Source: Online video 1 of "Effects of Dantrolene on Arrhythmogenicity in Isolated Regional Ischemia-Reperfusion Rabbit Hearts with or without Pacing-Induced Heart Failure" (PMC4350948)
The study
Rabbits with or without heart failure (induced by 4 weeks of right ventricular pacing) had a coronary branch tied for 30 min and reperfused for 15 min. The hearts were then isolated, perfused and optically mapped before and during 10 µM dantrolene, a ryanodine receptor stabiliser, to test what the drug does to arrhythmias.

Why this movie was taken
It shows a failing heart during dantrolene infusion under rapid pacing from the right ventricular apex. Hearts carried RH237 (membrane voltage) and Rhod-2 (intracellular calcium); this is probably the voltage signal, though this is not stated for the file. Red is depolarised, blue repolarised. Single panel: left ventricular epicardium, about 25 × 25 mm, including a reperfused zone not marked in the frames. Acquired at 269 frames/s; movie time step not given. Motion suppressed with cytochalasin D.

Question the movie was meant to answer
How do activation waves travel across the mapped surface during rapid pacing with dantrolene, and does their pattern change over time?

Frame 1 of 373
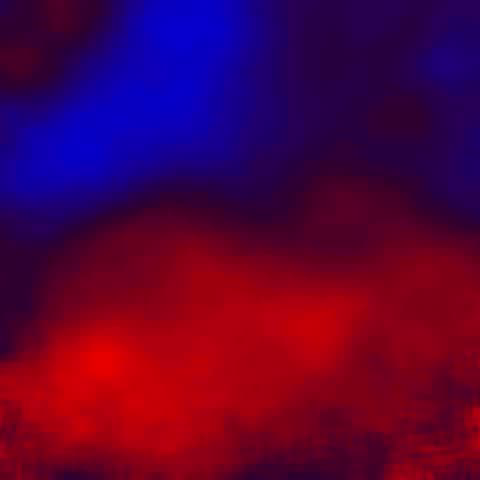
The sheet of ventricular myocytes on the failing left ventricle's outer surface is part-way through an electrical cycle: a broad region is depolarised while a neighbouring band is repolarised, with a graded border between them. In working myocardium, sodium current fires each cell and gap junctions pass current to the next, so one beat spreads as a wave. Calcium entering during the plateau opens ryanodine receptors, and the released calcium drives contraction (blocked here by cytochalasin D) and feeds back on voltage through calcium-dependent currents.

Heart failure commonly prolongs action potentials, weakens coupling and makes ryanodine receptors leaky; reperfusion injury adds local differences in excitability. Dantrolene should reduce the leak, and rapid pacing tests whether tissue still recovers and conducts uniformly on every beat.

The depolarised side is called apical here and the opposite side basal, purely as a convention, because the heart's orientation is not marked. One frame cannot show whether the border is an advancing front or a retreating tail of repolarisation, and a faint depolarised patch in one basal corner could be a beat starting or ending. The intermediate signal across much of the basal side could be partial recovery, early activation or spatial filtering. The speckled signal along the apical margin is probably weak fluorescence at the heart's edge, not fragmented conduction.

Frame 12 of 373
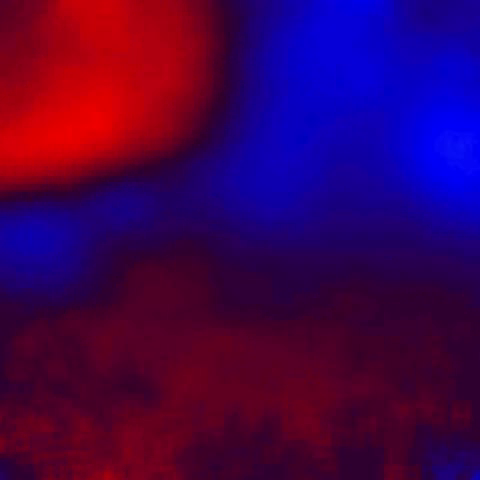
A new beat is sweeping into the mapped ventricle while the myocytes activated earlier finish repolarising. Depolarisation enters at one basal corner and spreads with a smooth, rounded, fairly sharp front, as expected when sodium-current upstrokes recruit coupled, excitable neighbours. The faint patch at that corner in the first frame was its first sign.

Elsewhere, recovery is slower and more diffuse: the intermediate basal tissue has repolarised, so partial recovery explains it best, and the apical signal fades without travelling. The first frame's border was therefore a repolarisation tail. Where the pacing site lies relative to this entry corner cannot be told from the surface alone.

The front now approaches tissue that is only partly recovered, leaving a narrow recovered band on its apical side. Sodium channels there may be incompletely available, which could slow conduction, but no block is visible.

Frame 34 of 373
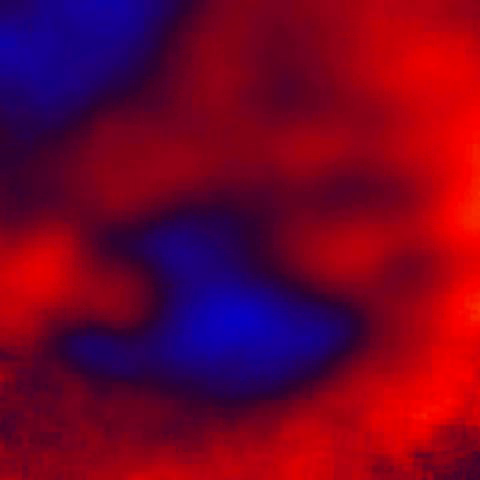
The beat crossed the failing ventricle unevenly: its front nearly paused near the entry corner, then two limbs broke away almost together. About 22 frames after entry, one fired the entry-side margin while the other, having run along the basal side, reached the opposite lateral margin and travelled down it over about ten more frames. Excitation is now closing around a shrinking pocket of unexcited myocytes toward the apex, while cells at the entry corner have already repolarised.

The pause weakens my earlier focus on incomplete sodium-channel recovery. The front also hesitated beside tissue that already looked well repolarised, so weak coupling, reperfusion injury or a change in fibre direction may have limited the current reaching the next cells. Rapid spread along the margins could alternatively include separate breakthrough from deeper muscle.

The pocket lies within the apical region that recovered late from the preceding beat. Late activation followed by late recovery on each beat would explain that, so this is delayed conduction so far, not demonstrated block. The early speckled signal at the apical edge remains too noisy to call a second source, and no re-entrant circuit is visible.

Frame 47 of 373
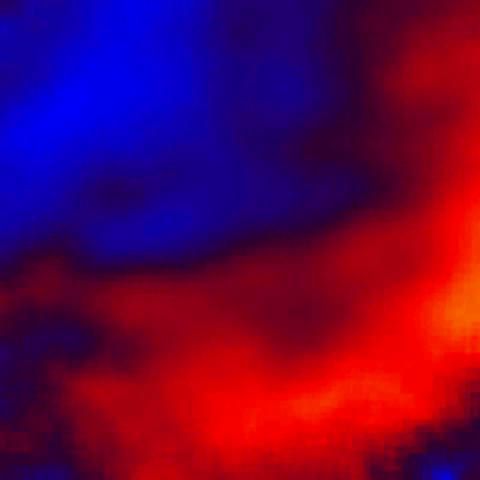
The beat has now excited most of the pocket, and repolarisation is following it from the entry corner toward the apex. The pocket filled from its apical and lateral sides, so myocytes there fired late but did fire. Late activation is producing late recovery: the apical muscle and lateral margin stay depolarised while the entry side has largely repolarised.

A small basal remnant of the pocket behaves differently. It never becomes clearly depolarised, then merges with recovering tissue, so my reading of simple delay now looks incomplete. Local conduction block there is possible, perhaps because poorly coupled or reperfusion-injured cells received too little current. A small, brief action potential blurred by filtering could look the same.

Recovered myocytes now lie beside depolarised ones, a gradient that could support re-entry if current re-excited them. Instead, the border keeps retreating apically as a recovery tail, with no returning wave visible.

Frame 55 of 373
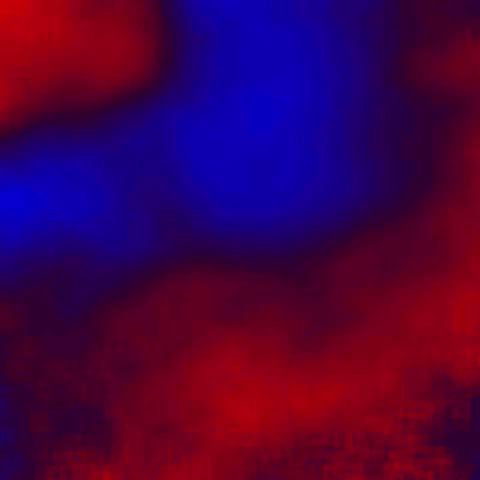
The next beat has entered the ventricle at the same corner before the apical muscle has recovered from the last one. Entry-corner myocytes depolarise together and the front bulges inward with a rounded edge, while apical and lateral cells fade more gradually in place, as expected for a sodium-current upstroke against slow potassium-current repolarisation. Repeated entry from one site, with a similar front, favours a fixed driver over a wandering re-entrant wave. The entries are about 47 frames apart; as the file shows each image about twice, that is probably near 87 ms. This is very fast for the ventricle, so the driver could be the pacing stimulus, which is not visible, or a rapid source beyond the map.

Two beats therefore share the surface, separated by a recovered band. The leading cells have had time to recover; those ahead toward the apex have had less, so the same slow crossing that delayed them last time may now give them time to regain excitability.

The suspect basal remnant is still without a clear depolarisation. A faint intermediate patch drifts there, but is too weak to separate late recovery from a small response. Whether it fires on this beat would help distinguish beat-to-beat alternation from fixed poor conduction.

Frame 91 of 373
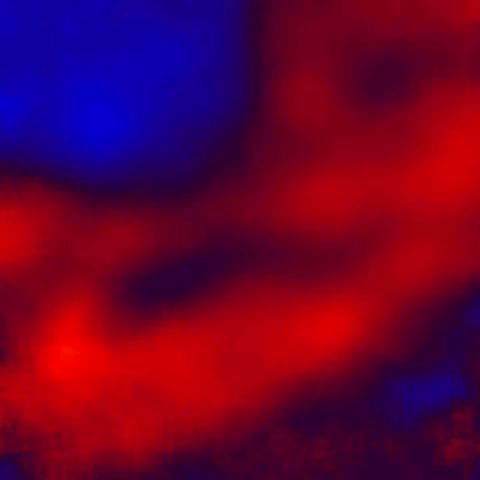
The new beat entered where the last one did and reached the entry-side margin after the same delay, about 23 frames, but the opposite lateral margin lagged. Its front again crawled beside the entry corner, then ran down the entry-side margin and, more slowly, across the middle. Excitation turned along the apical muscle, and the basal-lateral edge, an early route last time, fired about 32 frames after entry instead of 22, with the whole margin activating almost together with the apical muscle. Entry-corner cells are already repolarising.

That lateral muscle recovered late from the previous beat, so its sodium channels may have had too little time to regain availability. It looked well repolarised before firing, however, so this would require excitability lagging behind voltage, as known in ischaemic myocardium; a shift in deep-wall breakthrough could also reroute the beat.

Near the suspect remnant, a pocket is again weakly depolarised between activated bands, which favours a fixed conduction defect over simple alternation, although it could still fire. Earlier, a small depolarised island near the entry-side margin faded without spreading: late recovery or a local response, but not a propagating ectopic beat. No closed re-entrant circuit is visible.

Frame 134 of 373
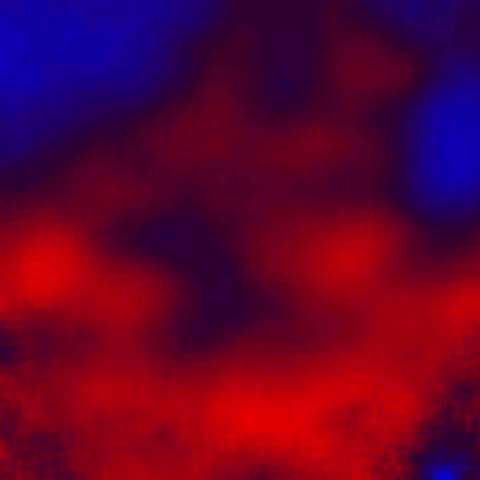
The failing ventricle has launched a third beat from the same entry corner, at roughly the spacing of the first two, which strengthens the case for regular pacing. The front again crept apically at first, then myocytes down the entry-side margin and middle fired. The apical muscle, still recovered moments before, then depolarised almost together, which suggests converging fronts or breakthrough from deeper layers. Entry-corner cells are repolarising.

The opposite lateral margin is again left for last, a recovered pocket bordered by depolarised apical muscle. Simple every-other-beat alternation would predict a return to the first beat's early lateral spread, so the altered route now looks more persistent, perhaps because late firing there leaves less recovery time before the next beat.

The wave also split around the suspect remnant and rejoined on its apical side, while the remnant stayed weakly depolarised. That favours poor coupling or injury, although opposing signals blurred together could mimic it. Such an obstacle could anchor re-entry, but no front has circled back.

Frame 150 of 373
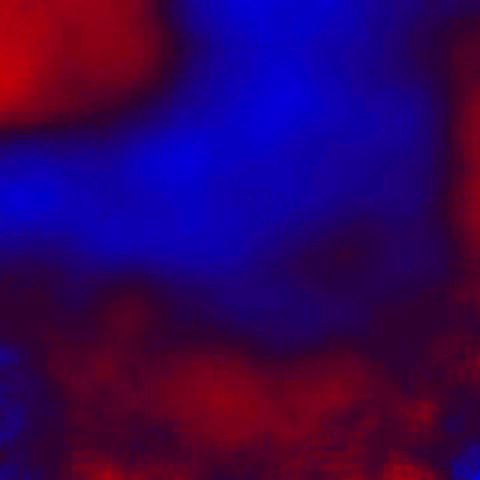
The third beat is still travelling through the lateral muscle when the fourth enters. Basal and middle myocytes have repolarised, while the depolarised apical muscle feeds a front that creeps up the lateral margin toward the base. The apical part of the margin recovers behind it, so this is probably a propagating pulse rather than a lingering plateau. The inner part of the lateral pocket reaches only an intermediate signal, so it may yet fire, or show only passive current from its neighbours.

The fourth beat begins in the entry corner before that pulse has climbed the margin, with recovered tissue between them. The lateral wave therefore did not start it across the mapped surface, which favours pacing, though a route through deeper muscle remains possible. The same overlap supports late firing as the reason lateral myocytes lose recovery time before each next beat.

The late pulse now borders recovered basal muscle, a setting that could permit re-entry, but no re-excitation is visible yet. The suspect remnant recovered early, without a clear depolarisation.

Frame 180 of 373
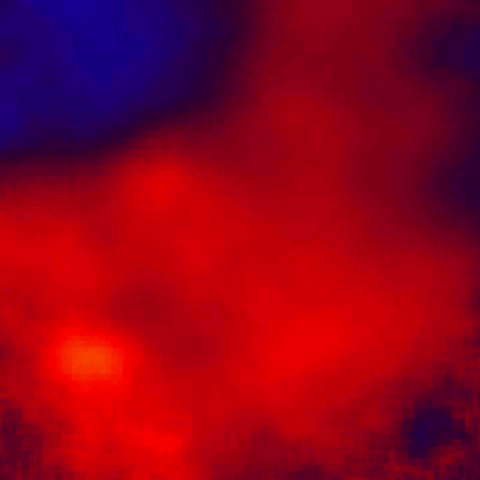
The third beat's late pulse reached the base and met the fourth beat head-on. The pulse climbed the lateral margin, firing the basal-lateral edge about 53 frames after corner entry, turned along the base toward the entry corner and merged with the incoming front, leaving no separate wave. Each front probably died on the refractory myocytes behind the other, so the pulse did come partway back through recovered muscle, but the incoming beat appears to have stopped it from completing a circuit. The basal-lateral edge then held one long depolarisation without a second upstroke, so the fourth beat was in effect dropped there.

The fourth beat's apical front again crept at first while the apical muscle finished recovering, then swept the middle and entry-side margin and closed around an apical pocket. That pocket and most of the lateral muscle have now fired; entry-corner and basal-lateral cells are repolarising. The mid-lateral edge remains dim, perhaps still recovering from the third beat.

No unexcited island persists in the middle, where the suspect remnant lay. This weakens my fixed-defect reading and favours poor excitability that varies between beats. The small island near the entry-side margin lingered without spreading until the front arrived, consistent with late recovery.

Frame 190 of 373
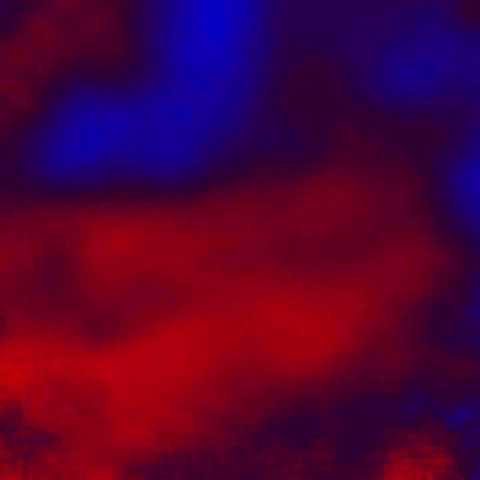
The fifth beat has entered at the same corner, weakly, while the apical and middle muscle is still recovering from the fourth. Entry-corner myocytes stay repolarised for most of the interval, then depolarise only faintly along both outer edges near its end, as if few sodium channels there were available. Entry came about 44 frames after the fourth beat's, which again favours a fairly regular driver. A recovered band separates these cells from the old wave, which fades apically and shrinks from the apical-lateral side, so residual depolarisation has not visibly re-excited the corner.

Lateral muscle behaves differently from the third beat: no late pulse climbs its margin. The basal-lateral cells recover, and the dim mid-lateral edge becomes more fully repolarised without depolarising here. That supports my suggestion that this edge was recovering from the third beat; it may have been too refractory to answer the fourth separately. If so, head-on collision and local refractoriness removed the returning pulse, and those myocytes now get extra recovery time. The fifth beat can test this: earlier lateral activation would support a rate-dependent conduction limit over a fixed barrier.

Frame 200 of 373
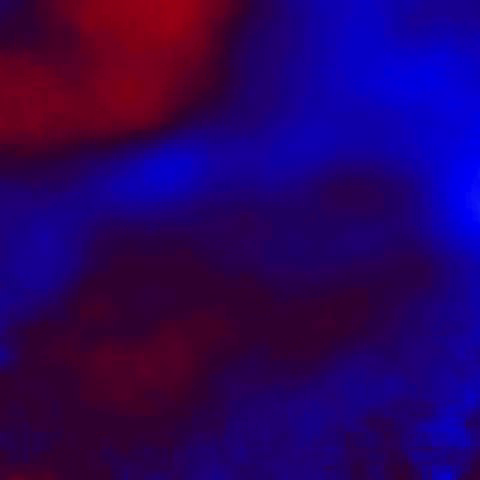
The fifth beat is entering unevenly while the fourth finishes recovering. Its front advances steadily along the base, but its apical-facing edge gains ground early and then nearly stalls beside myocytes that already look repolarised. The outermost entry-corner cells are beginning to recover. This repeated, direction-dependent slowing fits fibre orientation or weak coupling, with too little current reaching the muscle ahead; excitability lagging behind voltage could add to it.

Apical and middle muscle fades in place, with the entry-side and lateral margins recovering first. Late cells persist in a middle-apical patch and a small island toward the lateral side, which shrinks without spreading, so locally prolonged repolarisation fits better than an ectopic beat.

Basal-lateral and lateral muscle now forms a broad, strongly repolarised region without a late pulse climbing through it. The path the first beat used early is therefore open, at least by voltage, but the fifth beat has not reached it, so the test of rate-dependent conduction is still pending.

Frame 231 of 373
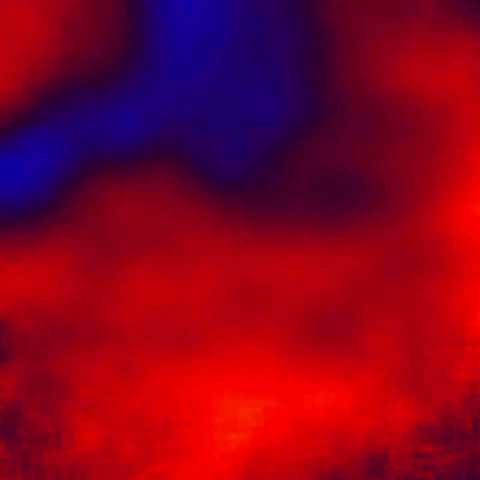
The fifth beat answers the test: lateral myocytes, given extra recovery time, fire early again, the basal-lateral edge about 27 frames after corner entry against 53 on the third beat. While the front stalled near the entry corner, its depolarised band narrowed as cells behind it recovered, so propagation probably came close to failing. It then revived, crossed the basal-lateral muscle and ran down the lateral margin. This favours a rate-dependent conduction limit over a fixed barrier, and corrects my reading of the late lateral route as persistent; it may last a few beats, then reset.

The entry-side margin also lit up as a patch separated from the main front, suggesting breakthrough from deeper muscle or a path outside the map. Both wings then closed on an apical pocket, which fired.

The sixth beat is already entering the corner, separated by recovered tissue. It comes early, about 37 frames after the fifth instead of 44-48, so the cells it meets have had less time to recover and entry is no longer strictly regular. A patch where the lateral-side island recovered late has depolarised only weakly, perhaps from incomplete recovery of excitability. No re-entrant circuit is visible.

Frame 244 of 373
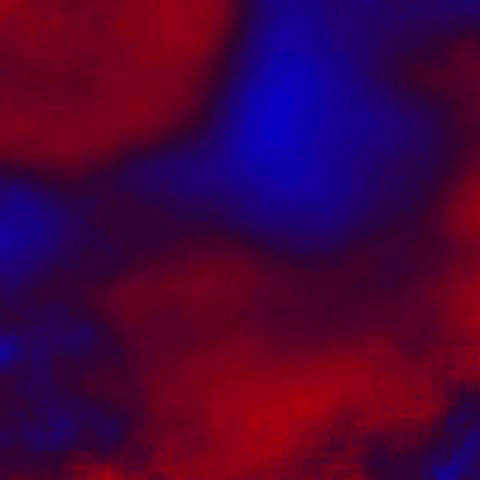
The sixth beat is advancing weakly from the entry corner while the fifth recovers ahead of it. Entry-corner myocytes first held a patchy, fading depolarisation with a weak notch, as if the beat might fail, then filled in as one rounded front and moved along the base faster than toward the apex. This resembles the fifth beat's stall and revival. Low excitability after a short recovery interval is the likeliest cause, with weak coupling adding to it.

The patch that depolarised only weakly on the fifth beat repolarised before its lateral and apical neighbours. That fits a small, brief action potential rather than slow recovery.

Near the entry-side margin, the new front lies close to the old tail, with an intermediate bridge between them that could be passive current or residual depolarisation. The entry-side apical muscle is largely recovered, whereas the middle-apical muscle and mid-lateral edge are still fading in place. A late-recovering lateral edge could again delay this beat there, as it may have on the second; no wave has turned back.

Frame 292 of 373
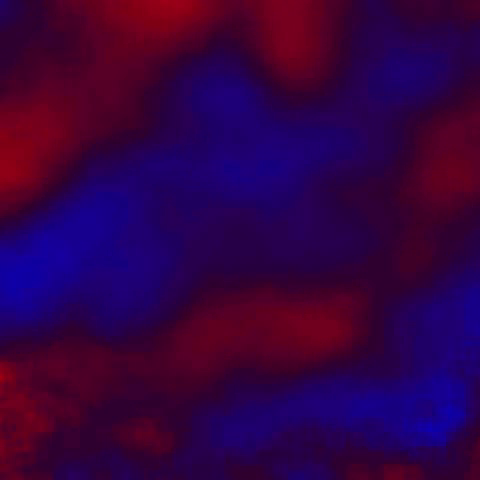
The sixth beat, which had entered early, came close to dying near the entry corner, then revived. Its depolarised band thinned to a faint basal-middle patch as cells behind it recovered, while a new patch lit the entry-side margin about 35 frames after entry, later than the 22-26 frames of earlier beats, perhaps fed from deeper muscle or beyond the map. From these remnants, excitation crossed the middle, swept the apical muscle and closed on the mid-lateral edge, which fired last, about 48 frames after entry. That edge had been strongly repolarised beforehand, so its late firing probably reflects the upstream stall rather than the slow local recovery I proposed. The band briefly curled into a hook, but no rotation followed.

A middle island, among the later-recovering tissue of the fifth beat, stayed weakly depolarised as the wave passed around it, which suggests incomplete excitability.

The seventh beat entered about 46 frames after the sixth, before the sixth had finished. It is now split into corner, entry-margin and separate basal patches as the outermost corner cells recover, so conduction is faltering again. A constant entry site with changing routes favours unstable, rate-limited conduction; without a pre-drug comparison, dantrolene's contribution stays unknown.

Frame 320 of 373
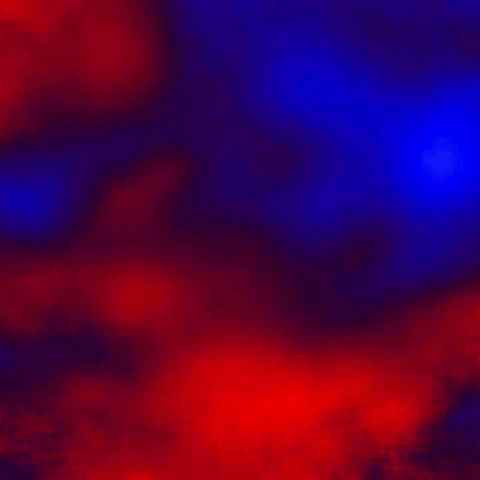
The seventh beat has partly failed: its inner limb died, and the beat survived by other routes. The separate basal patch pushed toward the middle as entry-corner cells recovered, then shrank and faded between myocytes that looked repolarised. This is the clearest local conduction failure so far; a small curved front probably supplied too little current to the muscle ahead, perhaps worsened by incomplete recovery of excitability.

Meanwhile, the entry-margin patch nearly vanished, revived and spread inward. Apical-edge myocytes fired while recovered tissue still separated them from that patch, implying breakthrough from deeper muscle or arrival from beyond the map. Both activations then merged across the apical muscle. The early speckling there has become coherent depolarisation, so weak fluorescence alone cannot explain it on this beat.

Basal-lateral and mid-lateral muscle remains strongly repolarised, while the eighth beat already fills the entry corner. As on the third beat, a late apical wave could climb toward base, but no turn-back is visible.

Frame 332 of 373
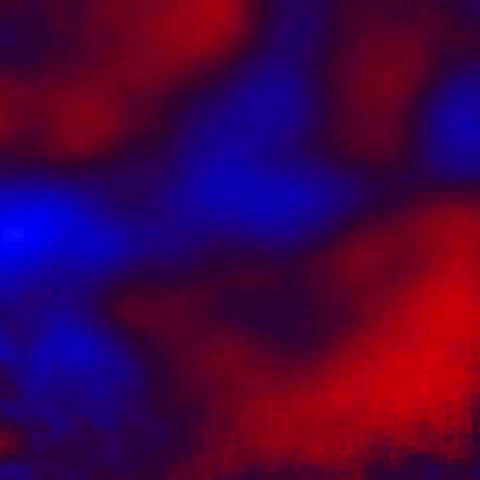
The seventh beat's surviving wave is now climbing the lateral margin toward the base, as the third beat's late pulse did. Myocytes along the entry-side apical margin repolarise behind it while lateral cells fire ahead, so this is propagation rather than a lingering plateau. The middle depolarised only weakly and is already fading, again suggesting small, brief responses.

The eighth beat advances along the base while its outermost corner cells begin to recover. Its apical-facing edge briefly met the seventh beat's residual middle depolarisation, but that bridge faded and a recovered band reopened, so current there did not sustain a shared wave.

Basal-lateral myocytes are also depolarising gradually as a separate patch, with recovered tissue between them and both fronts. Breakthrough from deeper muscle or arrival from beyond the map is likelier than a new ectopic source, though neither is proven. The patch lies in the pulse's path, so collision could again stop its return; no circuit has closed.

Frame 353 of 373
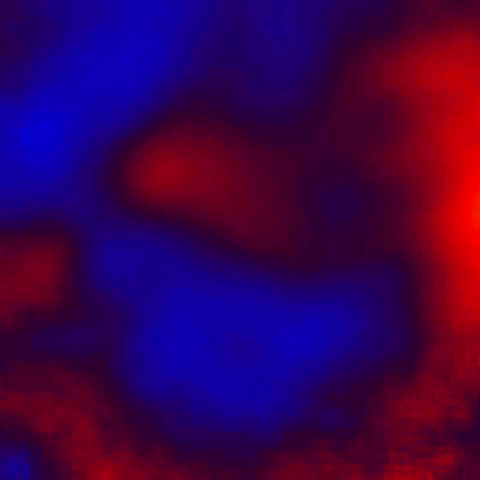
The eighth beat's direct wave nearly died, and the tissue again depends on other routes. Its front stalled and thinned to faint remnants as entry-corner myocytes recovered, then a small basal-middle island re-depolarised and grew toward the lateral side. Either a remnant slipped through and recruited more excitable cells, or excitation broke through from deeper muscle. The entry margin fired abruptly from well-recovered tissue as on the seventh beat, but is already shrinking while the entry-side apical edge depolarises.

The seventh beat's climbing pulse meanwhile fused with the basal-lateral patch, depolarising the whole lateral margin. No separate pulse ran on along the base, which fits collision ending its return there. That muscle still holds its depolarisation, and an intermediate zone now joins it to the island. This may be two fronts meeting, or lateral current re-exciting recovered middle cells, the nearest approach to re-entry so far. Repolarised middle-apical muscle is now nearly encircled, but no closed circuit is visible.

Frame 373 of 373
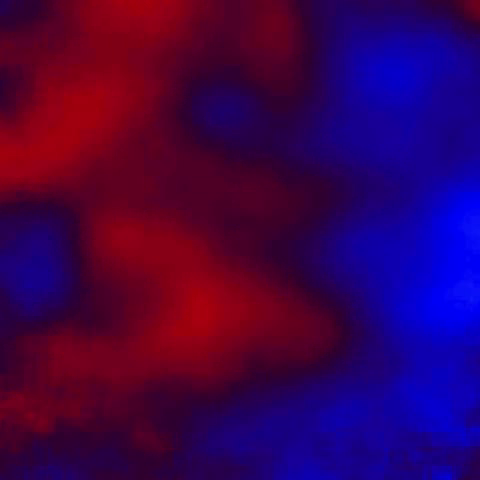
The eighth beat survives as two separate activations that join in the middle. The basal-middle island grew toward the apex, while entry-side apical myocytes fired and spread inward, so the nearly encircled pocket was excited from both sides. The lateral muscle meanwhile faded and a recovered band separated it from the island, whose strongest depolarisation lay on the entry side; this makes my suggestion of lateral re-excitation unlikely.

The ninth beat entered the same corner about 42 frames after the eighth, before the eighth had finished. Its front spread along the entry side and now merges with the eighth beat's fading depolarisation, where refractory cells probably limit it. The eighth beat's apical wedge has barely advanced beside strongly repolarised lateral muscle, so it may be blocking or only slow; the movie ends before this is settled. The basal-lateral edge has given no response to the eighth beat, as on the fourth.

Overall, entry kept to one corner, but its interval changed: 44-48 frames at first, 37 before the sixth beat and 42-46 after it. Routes changed from beat to beat, with local failures and rescues but no completed re-entrant circuit on this surface. Whether dantrolene helped or hindered cannot be judged here.

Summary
Each myocyte in this failing ventricle fires with a sodium-current upstroke, passes current through gap junctions and must recover before the next beat. If this is the voltage signal, the movie shows nine beats entering one corner, 44-48 frames apart at first, then 37 before the sixth and 42-46 afterwards. The file shows each image about twice, so if every distinct image is one camera frame, a beat lasts only about 85 ms, or 12 per second. In similar failing, reperfused rabbit hearts, pacing induced fibrillation at about 114 ms (PMC8473906), so not every region may be able to follow this rate.

On every beat the entry-side margin fires 22-35 frames after entry. The basal-lateral edge instead lags more with each beat: 22, 32, then 53 frames on beats one to three. The third's late pulse climbs toward the base and collides with the fourth (frames 150-180), which gives no separate response there. Lateral muscle gains recovery time and fires early on the fifth (231).

The early sixth beat nearly fails near entry. Later fronts thin, break up and survive through separate patches (244-373), and upstrokes along the base shrink to less than half. The seventh partly fails (320), and its pulse again climbs the lateral margin (332-353). Incomplete excitability and weak coupling probably limit conduction. No re-entrant circuit closed on the mapped surface.

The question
Activation always enters one corner, but its route across the ventricle changes. Entry fronts move slowly toward the apex and often faster along the base; lateral muscle may fire early (frames 34, 231), late (91, 292) or from a climbing pulse (150, 332-353). Later beats break into separate patches and partly fail (292, 320, 373).

The movie therefore clearly shows that the pattern changes over time, but only partly explains how waves travel. Deep layers, the pacing stimulus, the reperfused zone and heart orientation are unseen, and the signal type is inferred. The driver of the corner could be pacing or a rapid source beyond the map. Motion-suppressed rabbit hearts fibrillate at about 9 per second (PMC7264405), so a fibrillation-like rhythm cannot be excluded. Without a pre-drug recording, nothing here says whether dantrolene caused or lessened these changes.

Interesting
The basal-lateral edge answers six of the first eight beats. Its delay grows 22, 32, 53 frames before the fourth beat is dropped, then 27, 48, 63 before no response to the eighth. This resembles a Wenckebach-like four-beat cycle, in which delay builds until collision or block restores recovery time. With two cycles, confidence is moderate; because the edge itself fires fairly evenly, every 58-67 frames, a slower independent source could look similar. Longer recordings at several pacing rates could test it.

Fronts stalled beside myocytes that already looked repolarised, most clearly on beats five to seven. Excitability may recover after voltage, or coupling and fibre direction may supply too little current. The sixth beat's early arrival fits short recovery as one trigger. The stalls are fairly certain; the cause is not. Premature stimuli from different directions, microelectrodes and connexin or fibre staining could separate these.

Depolarised patches appeared apart from visible fronts at the entry margin and basal-lateral muscle (frames 231, 292, 332). Deep-wall breakthrough could rescue failing surface beats. Confidence is moderate, because arrival from outside the map or local firing remains possible. Transmural electrodes with panoramic mapping, or thinning the wall by endocardial cryoablation, would test this.

